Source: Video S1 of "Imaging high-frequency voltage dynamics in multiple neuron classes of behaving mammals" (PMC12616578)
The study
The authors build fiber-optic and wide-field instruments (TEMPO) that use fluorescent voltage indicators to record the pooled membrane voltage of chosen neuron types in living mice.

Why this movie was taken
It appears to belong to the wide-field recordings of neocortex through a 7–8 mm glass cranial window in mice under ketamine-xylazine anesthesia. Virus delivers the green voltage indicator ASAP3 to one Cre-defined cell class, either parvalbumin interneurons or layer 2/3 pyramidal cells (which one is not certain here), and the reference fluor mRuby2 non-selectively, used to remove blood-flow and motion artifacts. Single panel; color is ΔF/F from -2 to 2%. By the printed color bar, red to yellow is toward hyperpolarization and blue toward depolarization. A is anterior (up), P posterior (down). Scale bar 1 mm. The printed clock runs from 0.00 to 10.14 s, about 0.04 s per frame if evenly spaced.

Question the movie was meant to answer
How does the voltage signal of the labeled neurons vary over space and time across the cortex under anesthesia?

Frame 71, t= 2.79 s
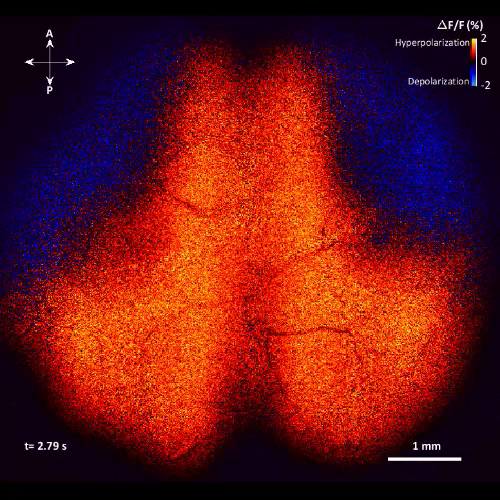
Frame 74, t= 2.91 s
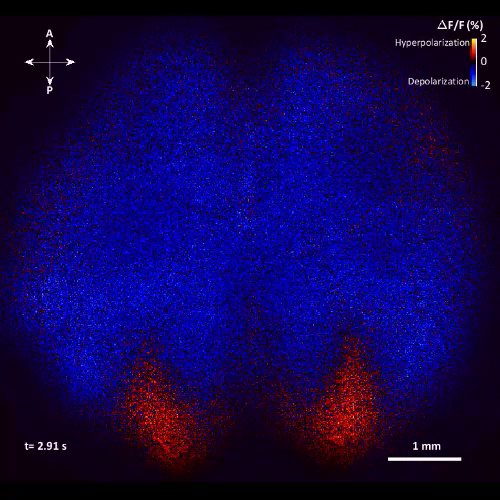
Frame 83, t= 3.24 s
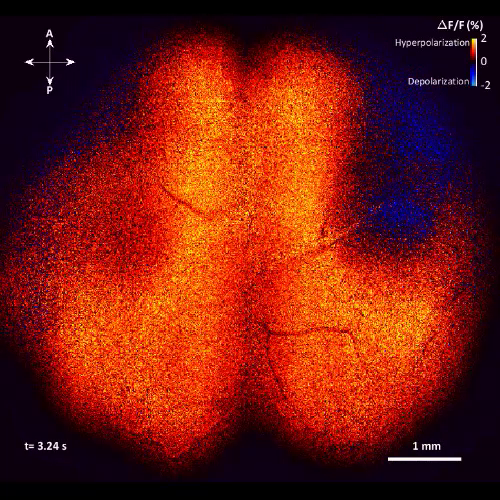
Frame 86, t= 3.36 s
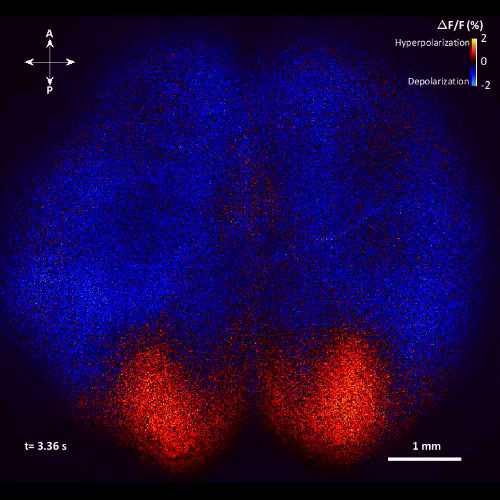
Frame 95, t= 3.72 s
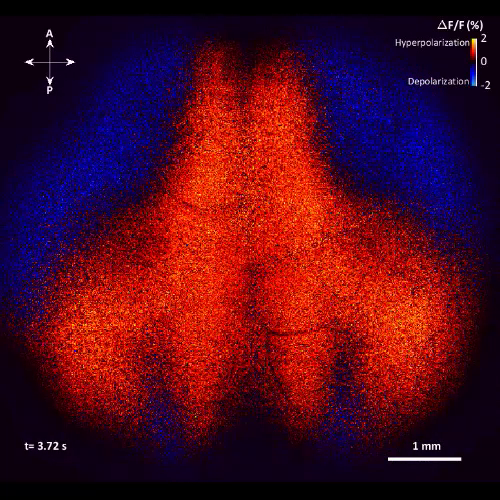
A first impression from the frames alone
Posteromedial cortex follows the lateral beat with a growing lag, drops a beat, then resets, like a Wenckebach conduction block. Seen: the labeled neurons of frontolateral cortex enter Down-like states about every 0.45 s, and the matching posteromedial Down state trails by about 0.10, 0.13, 0.22 and 0.28 s in successive cycles. Around 4.53 s posteromedial cortex only weakens instead of hyperpolarizing, the two regions then silence almost together at 4.89 s, and by 5.31 s the lag is back near 0.13 s. A shorter version may follow: posterior cortex silences late at 5.88-5.94 s, then stays depolarized through the lateral Down state at 6.66 s. Inference: this matches a driven excitable tissue whose recovery gets less complete on each beat until one beat fails. Two free-running rhythms with different periods would also drift, so the key question is whether posteromedial cortex is driven or independent.

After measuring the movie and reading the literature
Back of cortex slips behind, skips, then realigns
In one anesthetized mouse, the quiet phases of the rear-middle cortex fell further behind those of the front-side cortex over four beats, then skipped one and realigned; this happened clearly once in ten seconds, and the recording is too short to tell two slipping rhythms from a heart-like conduction block.

Not testable here: whether one region drives the other. The movie is 10 s from one mouse, with no pacing, no thalamic recording, and no other movie long enough to repeat the pattern (0 of 2).

Under anesthesia, mouse cortex alternates between depolarized (Up) and hyperpolarized (Down) states that often travel from front to back. The first reader saw posteromedial cortex enter Down later on each beat, skip one, then realign, and likened it to Wenckebach block.

What is seen holds. Onset lags are 0.09, 0.12, 0.22 and 0.28 s, then no posterior Down, then 0.03 s, then 0.10 and 0.26 s, the same in both hemispheres. The delay sits at a boundary about 2 mm along the path, with visual and retrosplenial cortex moving together. The growth depends on the landmark: it is clear at mid-height but absent at peaks and at 70% height. The full four-beat sequence occurs once.

The cause is undecided. Against drive: over the movie, 13 posterior onsets show no preferred phase in the lateral cycle (R = 0.10), and simulated driven followers gave a value this low in at most 0.9% of runs. A rate mismatch of 0.44 against 0.54 s reproduces the linear lag growth and the skip.

For drive: 14 of 15 posterior onsets fall within a plausible following window, against 72% expected (P about 0.06). Lag falls with recovery time more tightly than in surrogates (rho -0.89 against -0.74, P = 0.033); most of that correlation is arithmetic, because lateral onset time enters both quantities with opposite sign. The whole sequence arises in 6-18% of independent surrogates drawn from the movie but 22-49% of driven simulations. These windows and tests were chosen after seeing the data. Six lateral beats were unfollowed; four fell while posterior cortex was already Down, which both readings allow, and two after recoveries similar to followed beats.

I put weakly coupled rhythms with phase slip at about 55%, intermittent shared input at 20%, and Wenckebach-like drive at 18%. Skipped beats leave a small synchronous posterior deflection, so the regions are probably not fully independent unless that is spillover.

In the passages read, the paper describes this movie only as anterior-to-posterior waves, with a mean motor-to-visual lead of 103 +/- 41 ms. Its panels already show anterior events without a posterior partner (Fig. 4E; Fig. S6E). The nearest paper opened, PMC8055070, describes interacting delta waves; what remains new is one example of progressive lag, skip and realignment.

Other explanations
1. Recovery-limited drive, Wenckebach-like: about 18% (inference). For: the four items listed against the preferred reading. Of six unfollowed lateral beats, four fell while posterior cortex was already Down, which refractoriness would also predict, so they do not separate the readings. Against: the phase test with its positive control; the other two unfollowed beats had recoveries of 0.12 and 0.10 s, while followed beats had 0.00-0.14 s in 6 of 13 cases; one posterior Down began 0.25 s before the next lateral one (1.79 s).

2. Intermittent shared input (for example thalamic) that realigns both territories, with slip between: about 20% (inference). For: 6 of 15 posterior onsets are within 0.06 s of a lateral onset, including a whole-window onset at 4.76-4.79 s. Against: that count is not beyond surrogates (mean 25%; P = 0.25).

3. Ordinary anterior-to-posterior delta waves of variable speed: about 5%. The paper's average lag covers the mean but not the skipped beats.

4. Artefact of display, timing or hemodynamics: about 2% for the lag pattern. Printed clock checked, hemispheres agree, sub-second swings are large, and the authors describe unmixing against a reference (Fig. S5). It could still explain the small deflections in skipped beats.

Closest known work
Nearest opened: PMC8055070 (passages), voltage imaging of delta waves in anesthetized mice. Same: anterior-posterior waves that change direction when they meet local sources and sinks. Left as new: a single example of lag growing over successive beats, then a skip and realignment between two territories.
PMC12616578 (source, passages): same preparation; mean anterior-to-posterior lag; no beat-to-beat lag found.
PMC5401891 (passages): slow-wave motifs including somatosensory to visual/retrosplenial; analyses only events recruiting at least 50% of the area.
PMC7189682 (passages): calcium imaging under ketamine-xylazine; frontal origins, with some near retrosplenial cortex in one mouse; keeps waves recruiting at least 75% of pixels.
Not opened, abstract openings only: PMC7835516 (burst suppression with local asynchrony) and PMC3882242 (recovery rate in a spreading-depression model).

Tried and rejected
- Repeated frames: none. The clock skips 30 ms every third or fourth frame; handled.
- Other landmarks: growth is absent at 70% height and peaks and not monotonic at 30%.
- Up-onset lags (0.14, 0.11, 0.20, 0.23 s, then 0.14 s at 5.09 s) rise less regularly.
- Fixed-lag coupling over the movie: not above shift null; the same measure gives r = 0.45 at 0.17 s within 2.4-5.0 s.
- First recovery calculation mis-assigned the 3.87 s beat because of a tie; corrected in a check.
- Raw recovery-lag correlation as proof of block: rejected as mostly arithmetic.
- My own earlier argument that beats dropped while posterior cortex was already Down tell against block: withdrawn, since refractoriness predicts it too.
- My earlier statement that posterior onsets at 0.99 and 8.55 s were unrelated to lateral ones: withdrawn; they follow by 0.17 and 0.24 s.
- Ten literature searches in all (open-access titles and abstracts) found no Wenckebach-like cortical delta-wave report.

